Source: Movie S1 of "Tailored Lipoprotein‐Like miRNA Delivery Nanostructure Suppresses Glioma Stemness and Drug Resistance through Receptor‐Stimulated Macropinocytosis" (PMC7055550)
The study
The authors build small lipid nanoparticles coated with the protein ApoE3, with or without peptides that mimic parts of SDF1, the ligand of the receptor CXCR4. They test how glioma initiating cells (GICs), grown from a patient's tumour as spheres in serum-free medium, handle the particles.

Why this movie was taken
It compares two particle types on live GICs. Left panel: DiI-LNP, with ApoE3 but no SDF1-mimic peptide. Right panel: FH38-DiI-SLNP, which also carries FH38, a peptide with both the CXCR4-binding and CXCR4-activating motifs of SDF1. Both are labelled with the red fluorescent lipid dye DiI (channel printed as Alexa Fluor 568), overlaid on brightfield (grey). Particles were added directly to the dish, at 20 µg/ml of the lipid DMPC according to the paper's uptake methods. The printed clock runs from 0 to about 5 h 54 min. Scale bars 200 µm; the two panels are not at exactly the same magnification.

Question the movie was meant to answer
Where does the red particle signal appear over time in each panel, and does it differ between the two particle types?

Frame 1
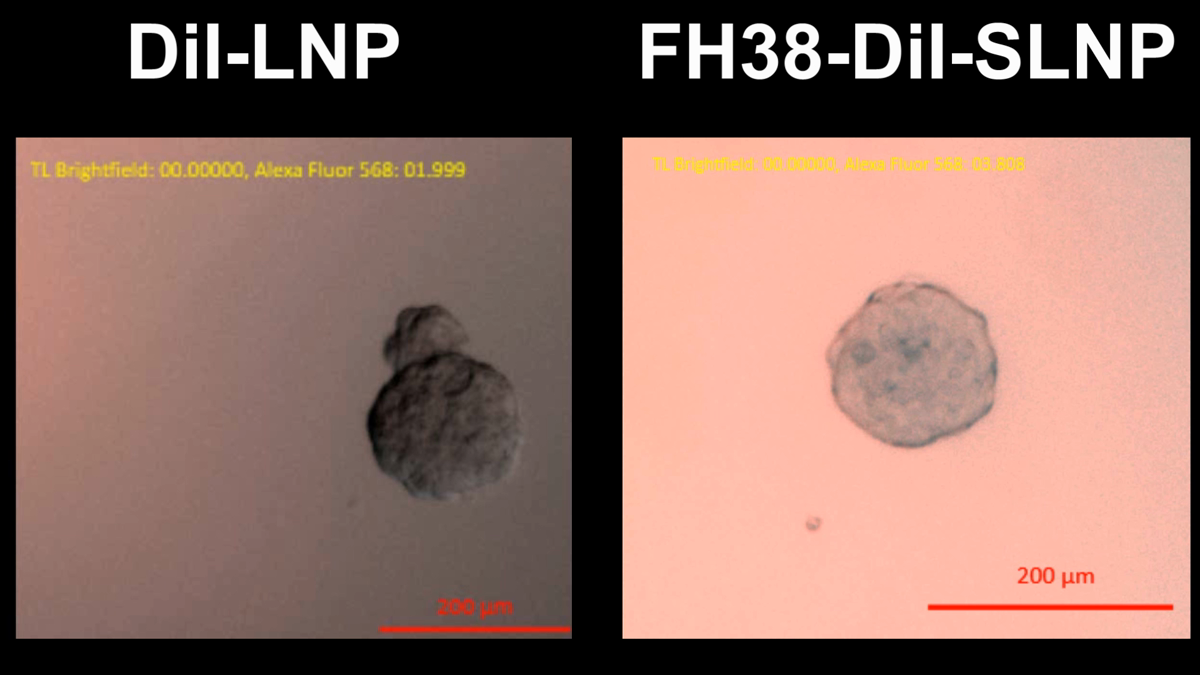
Glioma initiating cells grown without serum stay stem-like and stick together as free-floating spheres, so a particle meets the outermost cells first and must pass through tight intercellular spaces, or from cell to cell, to reach the core. ApoE3 on both particles can engage LDL-receptor family proteins, which in other cells carry lipoproteins inside by clathrin-mediated endocytosis. FH38 adds a second possible handle: CXCR4, a chemokine receptor that is typically internalised after its ligand SDF1 activates it. The comparison therefore asks whether engaging CXCR4 changes how much particle lipid the cells gather, how fast and where. DiI reports that lipid, whether bound at the surface, endocytosed or transferred into cell membranes; it does not report microRNA release.

At time zero, neither sphere has visibly concentrated DiI. The left one is a compact mass with a smaller lobe of cells attached; the right one is a single rounded sphere, roughly 140 µm across, with individual cells bulging at its edge. DiI signal is spread through the medium instead, and the right sphere looks weaker than its surroundings, consistent with particles still outside it. That diffuse signal is uneven and much stronger on the right, perhaps from illumination or display scaling, so the panels' absolute brightness cannot be compared directly.

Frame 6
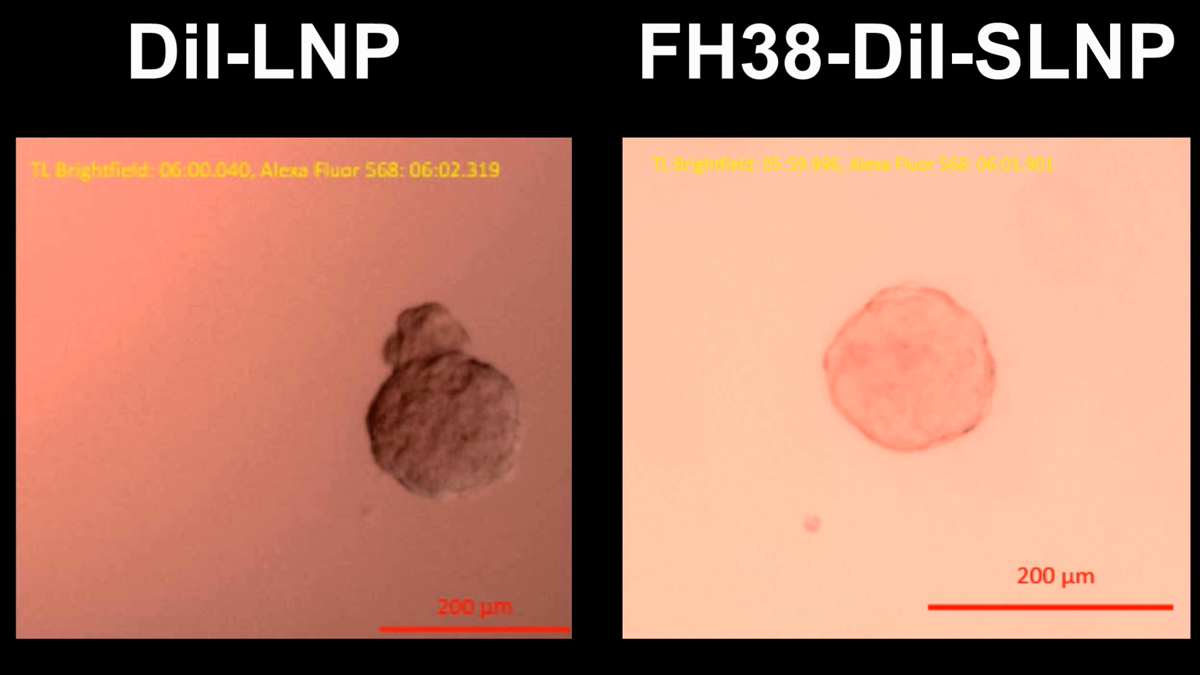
Within the first six minutes, neither sphere shows net capture of particles. The sphere given FH38 particles seems to light up, but DiI display has jumped across its whole dish, and the sphere looks stronger mainly because its darker tissue shows the saturated overlay more vividly. Allowing for that, its DiI level is still slightly below the medium's, at the rim as well as over the centre. Most particles are therefore probably still outside, with the bulk of the sphere displacing labelled medium. Receptor binding at the plasma membrane can happen this fast, so some particles may already be docked on outer cells, but too few to separate from the surrounding fluid.

The sphere given particles without FH38 also stays weaker than its medium, by roughly a fifth. DiI signal rises across that medium and tints the sphere too, which could be mixing particles or display scaling rather than uptake. So there is no early difference between the particles to credit to CXCR4. Both spheres keep their shape.

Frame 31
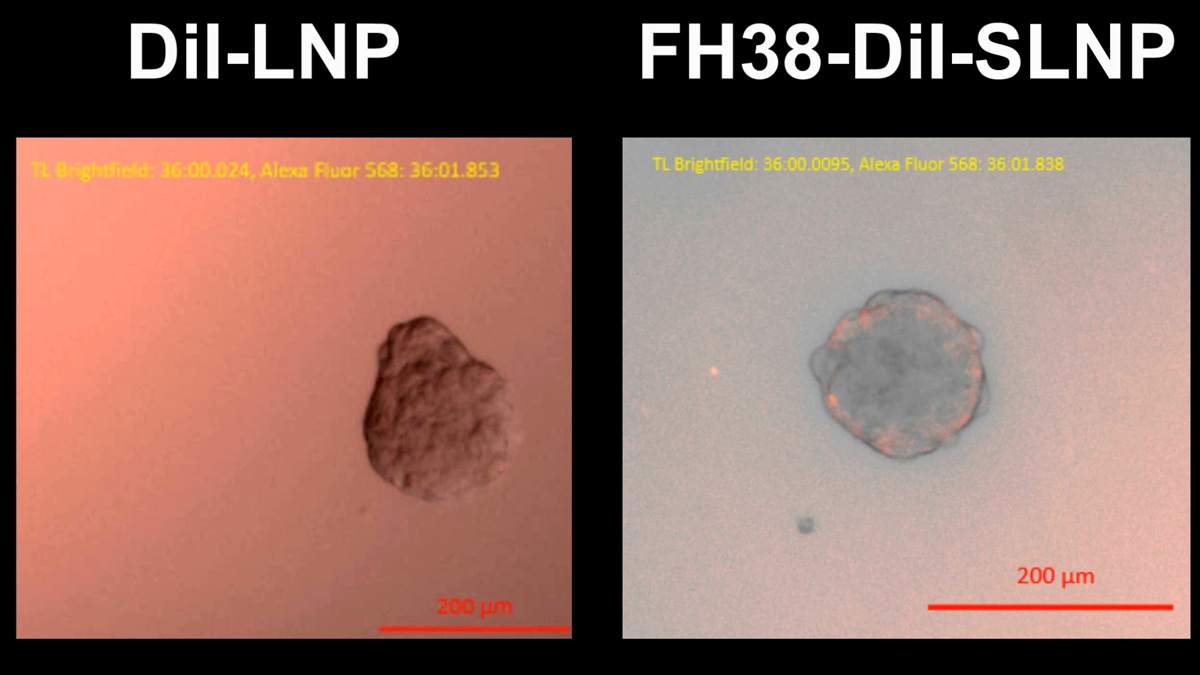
The sphere given FH38 particles is now concentrating DiI in its outer cell layer. Small bright spots form a broken ring just inside its edge while the centre stays weak. The pattern emerges between about 18 and 30 minutes, and at 30 minutes the outer zone first rises above the medium while the centre remains below it. Clustered spots fit particles gathered into endosomes, possibly through CXCR4 or ApoE receptors, although surface clumps would look similar. The weak centre suggests that the outer cells capture particles before they penetrate. In glioblastoma-line spheroids, silica-coated gold nanotags also stayed in the outer layers after 4 h (PMC10332387), but thick tissue could also hide signal here. Several bulging cells or blebs outside the ring carry little DiI, so capture is uneven.

The sphere given particles without FH38 is still weaker than its medium and shows only faint DiI spots along one edge. Its smaller lobe has sunk into the main mass, smoothing the cleft, probably as cell–cell adhesion and cortical tension pull the two together. Rotation could contribute to this appearance.

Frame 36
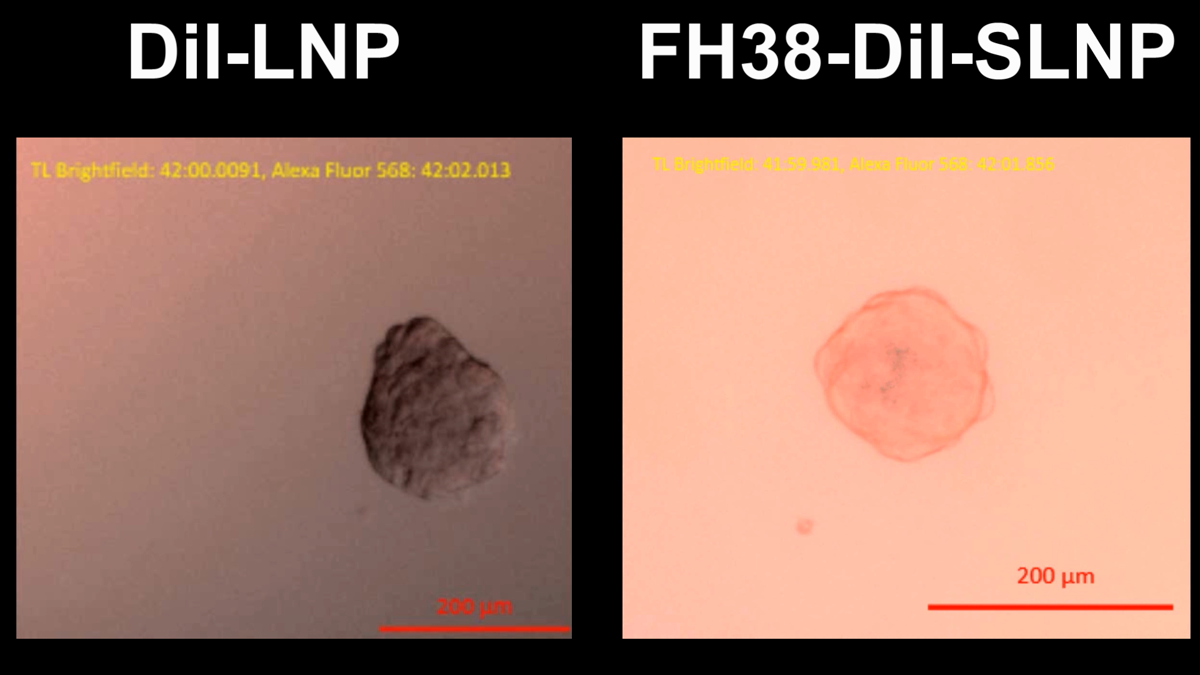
The outer cells of the FH38-treated sphere are still holding the DiI they had gathered, although the broken ring of spots is hidden because signal saturates the medium and sphere alike. Beneath that wash the outer zone stays slightly stronger than the medium and the centre slightly weaker, the same order as at 30 minutes. A display jump is far likelier than a burst of uptake, because cells could not fill the whole dish with dye in six minutes. The only places where DiI visibly drops out are small patches near the sphere's centre. That agrees with a particle-poor core, though overlying tissue could also dim signal there.

The peripheral cells are meanwhile reshaping: the bulge on the sphere's left flank has broadened and flattened, giving a smoother outline, probably through actomyosin tension in the cell cortex or bleb retraction.

The sphere without FH38 still shows no clear DiI accumulation, and its faint edge spots have faded with the medium signal. That joint fall is probably also scaling, so it shows neither particle depletion nor release. Its lobe is little changed.

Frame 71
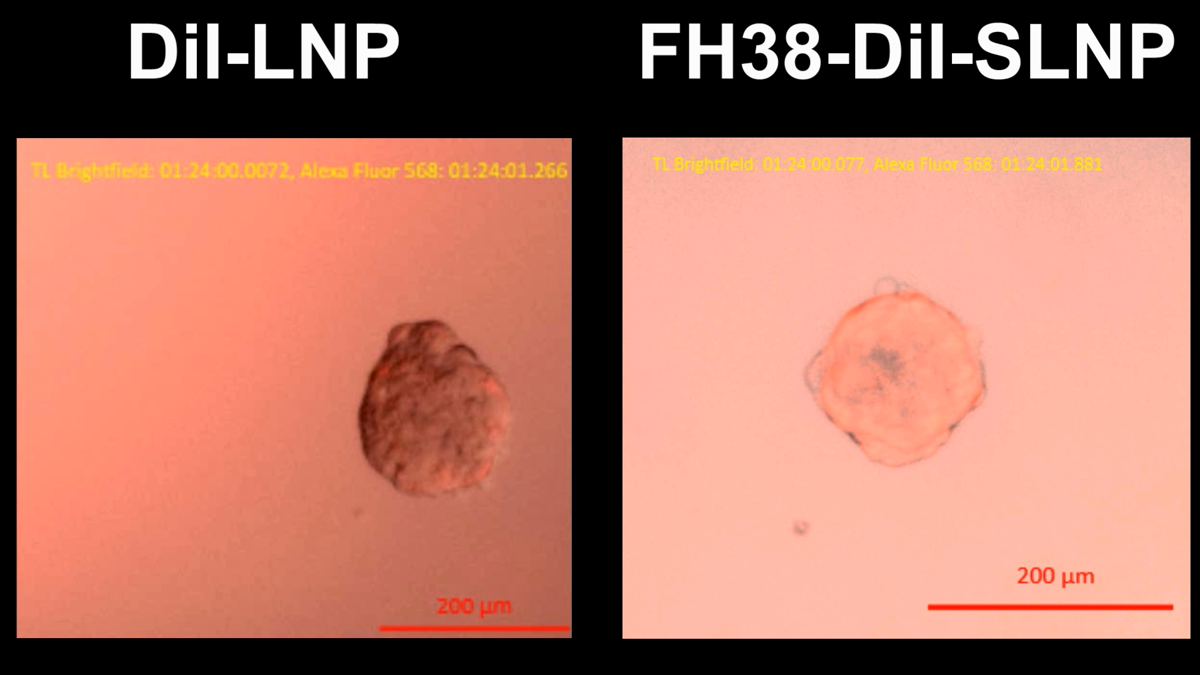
The FH38-treated sphere keeps accumulating DiI, and its labelled outer zone is widening inward. The scattered peripheral spots have merged into a nearly continuous band. The weak centre has shrunk to a small off-centre patch, even compared with the hour mark's closest match in medium signal. Continued endocytosis by the outer cells, plus particles seeping between cells or DiI passing between membranes, could explain this. Filling of cells above and below the core would look the same. Clear, rounded bulges at the edge, one newly prominent at the top, remain poor in DiI; they are probably blebs or loosely attached cells.

The sphere without FH38 is now gathering DiI too, later and in patches. Bright spots line the flank facing away from the stronger medium signal, so the background gradient alone cannot produce them. ApoE-receptor uptake probably contributes, making FH38 an enhancer rather than a requirement. Its lobe's cells bulge again and the cleft has reappeared, so the fusion I suggested earlier was not steady; rotation or cell movement fits better.

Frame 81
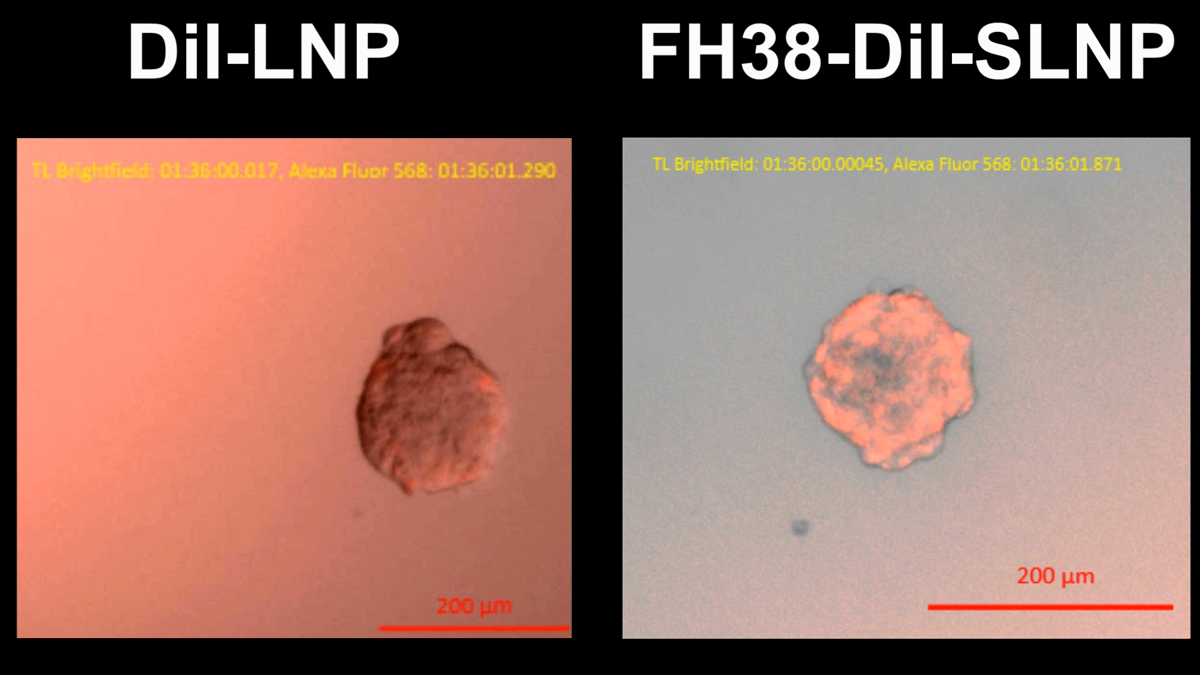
The FH38-treated sphere is holding DiI far above the level in the medium, so its cells have concentrated particle lipid rather than merely being bathed in it. As medium signal drops, mostly through display scaling, the label stays strong and resolves into bright, cell-sized patches and clumps. They are densest in the outer zone, with dark gaps around a weak centre, as expected if neighbouring cells differ in receptor level or access to particles. The nearly continuous band and tiny core I described at 1 h 24 min were therefore exaggerated by saturation; the larger core now visible does not mean that cells lost DiI. Cells bulging at the lower edge now clearly carry label, while the left bulge persists as a clear protrusion with little DiI, more like a bleb or an unloaded cell.

In the sphere without FH38, label along the flank away from its lobe and along the base is joining into a crescent, with weaker spots near the lobe. This outer zone has only now risen above the medium, about an hour later than with FH38, consistent with slower, ApoE-mediated or nonspecific capture at the surface.

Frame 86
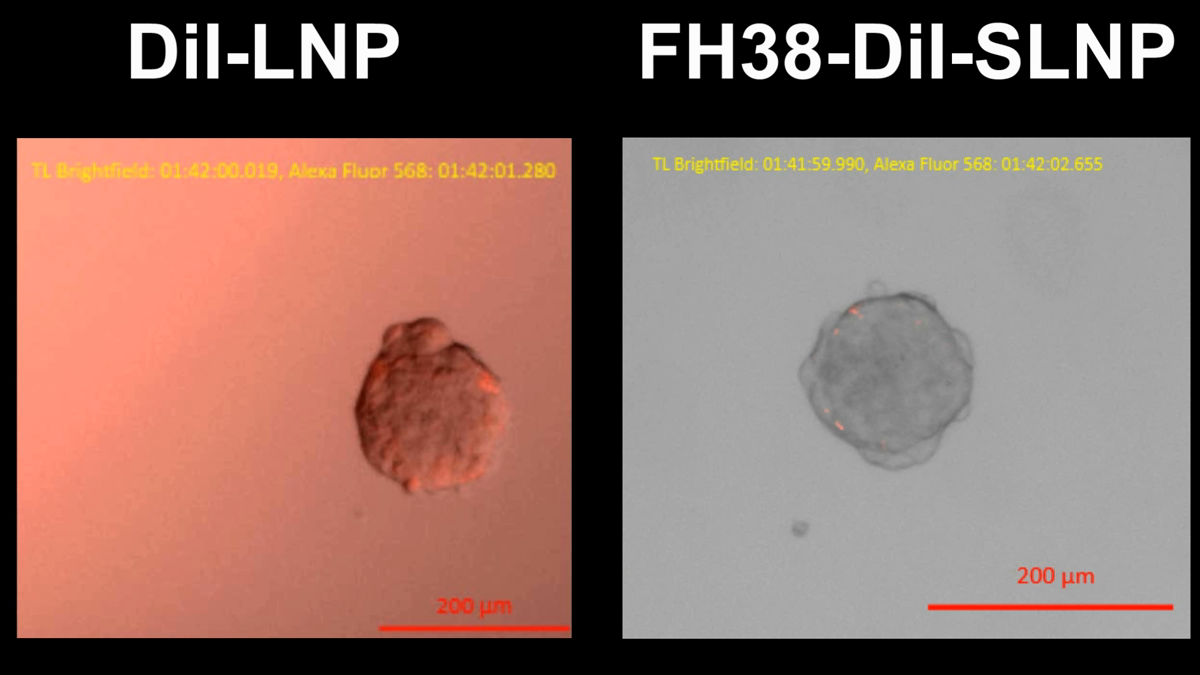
The FH38-treated cells have probably kept their DiI. Signal disappears from the medium and from most of the sphere together within six minutes, which points to display scaling rather than export or breakdown of the dye. The few spots that survive this harsher display mark the cells' most concentrated particle lipid. They lie just inside the main outline, mostly on the left flank, as expected for loaded endosomes in outer cells, though surface-bound clumps remain possible.

With the overlay gone, thin, clear bulges surround the compact mass at its base and flanks, resembling blebs or loosely attached cells.

The sphere without FH38 gains slightly brighter spots on its upper right flank and base while its medium does not brighten. This suggests slow, patchy capture continues, probably through ApoE receptors or nonspecific adhesion.

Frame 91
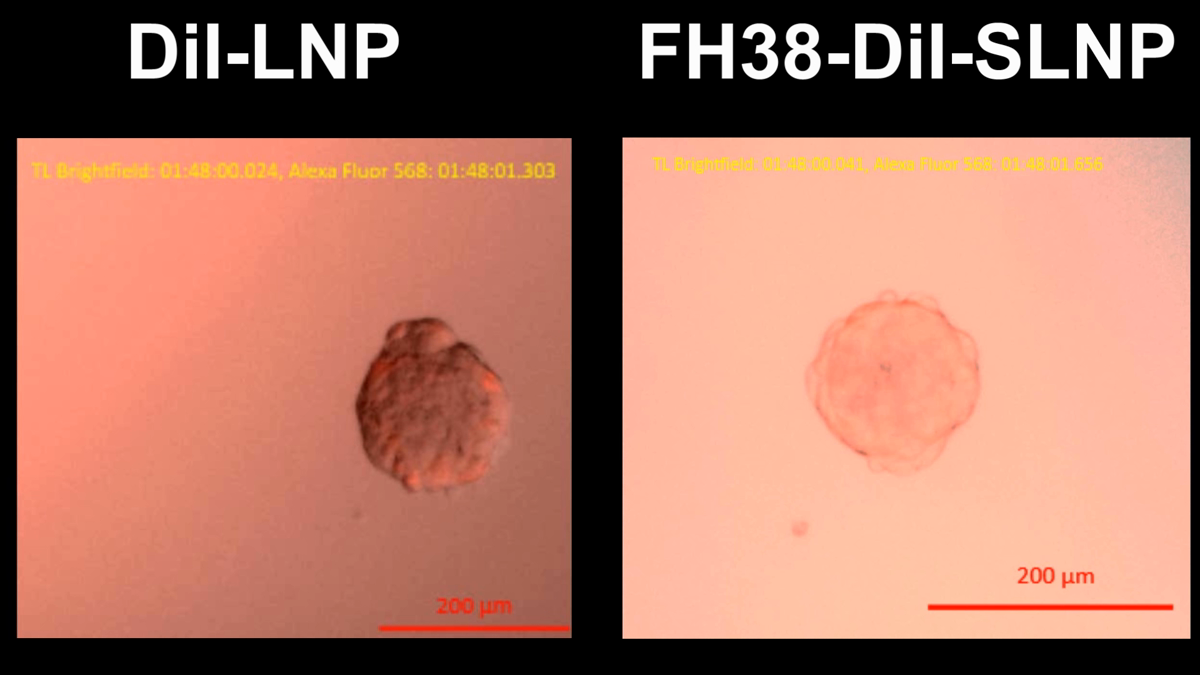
The FH38-treated cells' uptake cannot be followed across this interval, because DiI display jumps from almost nothing to saturation throughout the dish within six minutes. No cell process could refill the medium that fast, so this swing supports reading the last disappearance as scaling, not export. Near saturation, the small drop-outs at the rim and near the centre say little about which cells are loaded.

The sphere's surface is visibly active: a second clear bulge now stands beside the one at the top, the upper-right bulge is broader, and a smaller one just below it has gone, while the core mass keeps its shape. Such turnover fits blebbing, driven by cortical contraction and local membrane detachment, though loosely attached cells could also shift.

The sphere without FH38 keeps its crescent of label along the flank and base, slightly clearer as its medium dims. Its outer zone now exceeds the medium, while its centre does not, so its outer cells are retaining and probably still gathering particle lipid.

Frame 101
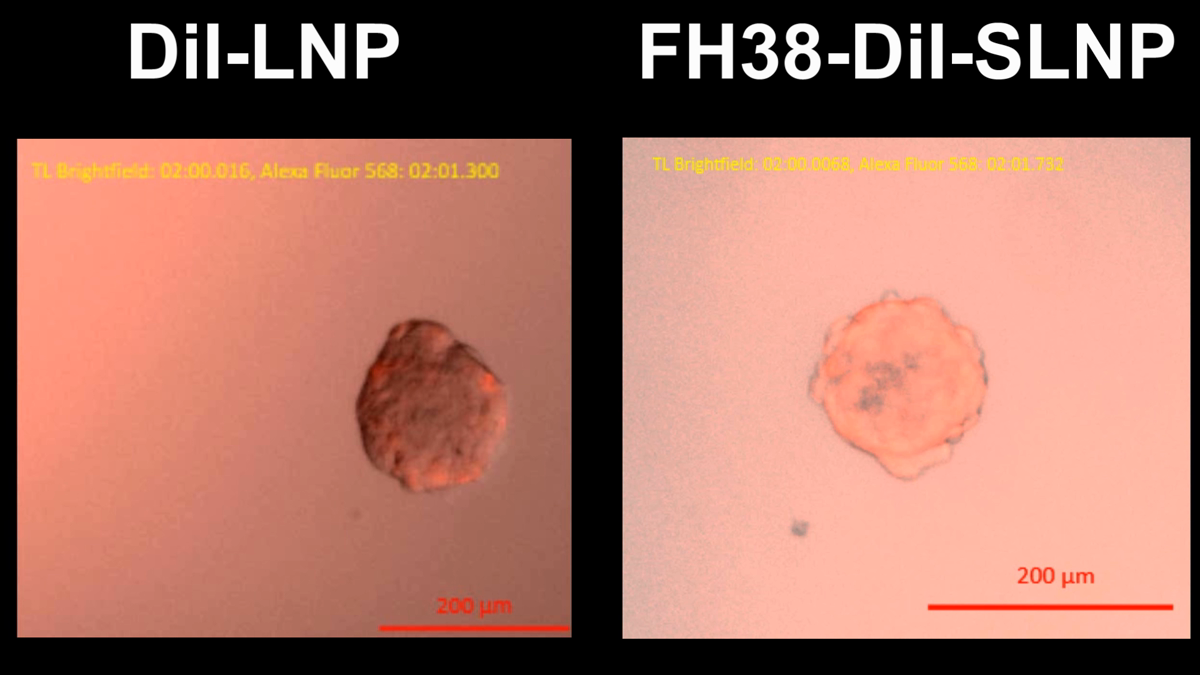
The FH38-treated sphere is holding particle lipid in most of its cells while a region near its centre stays DiI-poor. With the display no longer saturated, the sphere again stands out from the medium. A ragged, off-centre patch with little DiI sits in the same place at 1 h 54 min and 2 h. That persistence supports a poorly supplied core, though thick or dense tissue could still dim signal there. Outer cells probably capture particles before they get deeper. The patch's slight widening need not mean loss of lipid, since display scaling is shifting too.

The rim protrusions keep changing: the paired bulges at the top are reduced to one, still without DiI, while the base bulge extends further. The base bulge is close to the medium in signal here, so its load cannot be judged. This fits blebbing or shifting loose cells.

The sphere without FH38 is spreading its label inward from the flank and base: the part of its face that exceeds the local medium grows from about a third to just over half, and by 2 h even its centre is level with or slightly above the medium. Slow capture is therefore continuing. Its lobe flattens against the main mass by 2 h, another reversible rearrangement or rotation.

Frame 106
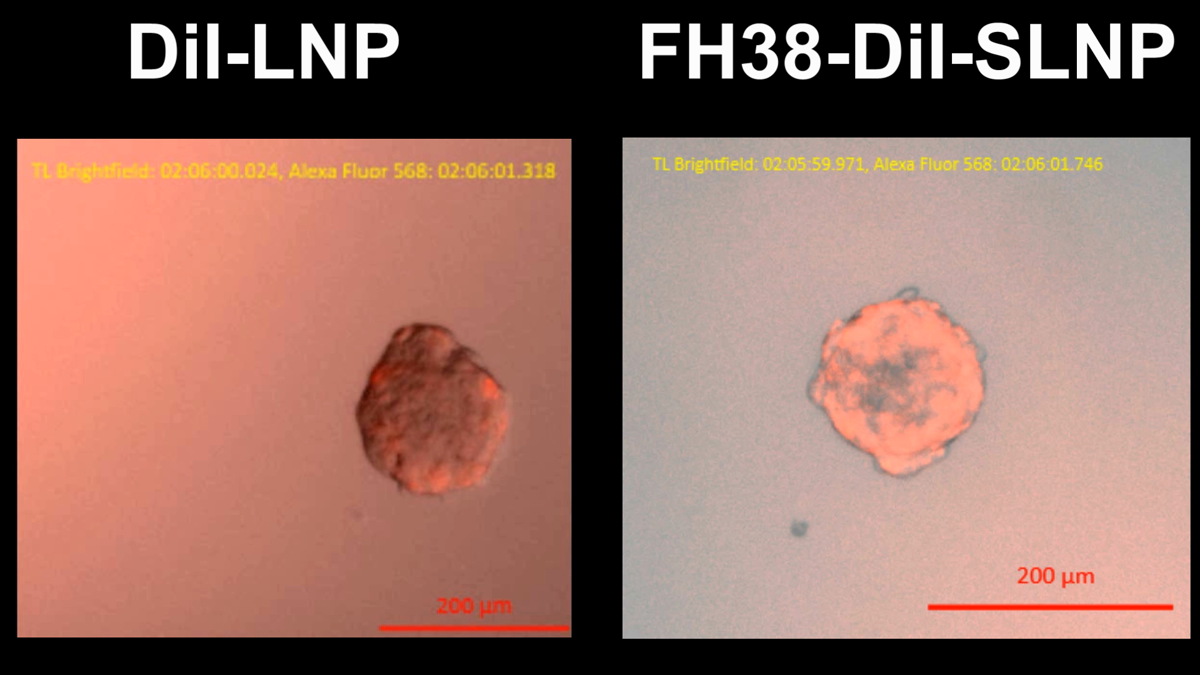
The FH38-treated cells are retaining concentrated particle lipid while the medium signal drops, again mostly through display scaling. Label now fills a broad, nearly continuous outer zone, and the DiI-poor region spreads as branching gaps from the same off-centre place seen at 2 h. Its widening probably exposes weakly labelled cells that the brighter display hid, rather than lipid loss. A stable, poorly supplied interior fits capture by outer cells with limited passage inward, although dense tissue could still dim the signal.

The protrusions differ. The base bulge holds DiI above the medium, so it probably contains particle-loaded cells. The top one stays clear and has leaned over and lengthened, more like a bleb or loosely held cell.

The sphere without FH38 keeps strong label along its right flank and base, with a fainter excess over the medium across much of its face, so its loading is broader than its bright spots suggest. It still stands far less clearly above its medium than the FH38-treated sphere does. Its lobe rises again and the cleft deepens, another reversal that argues against steady fusion.

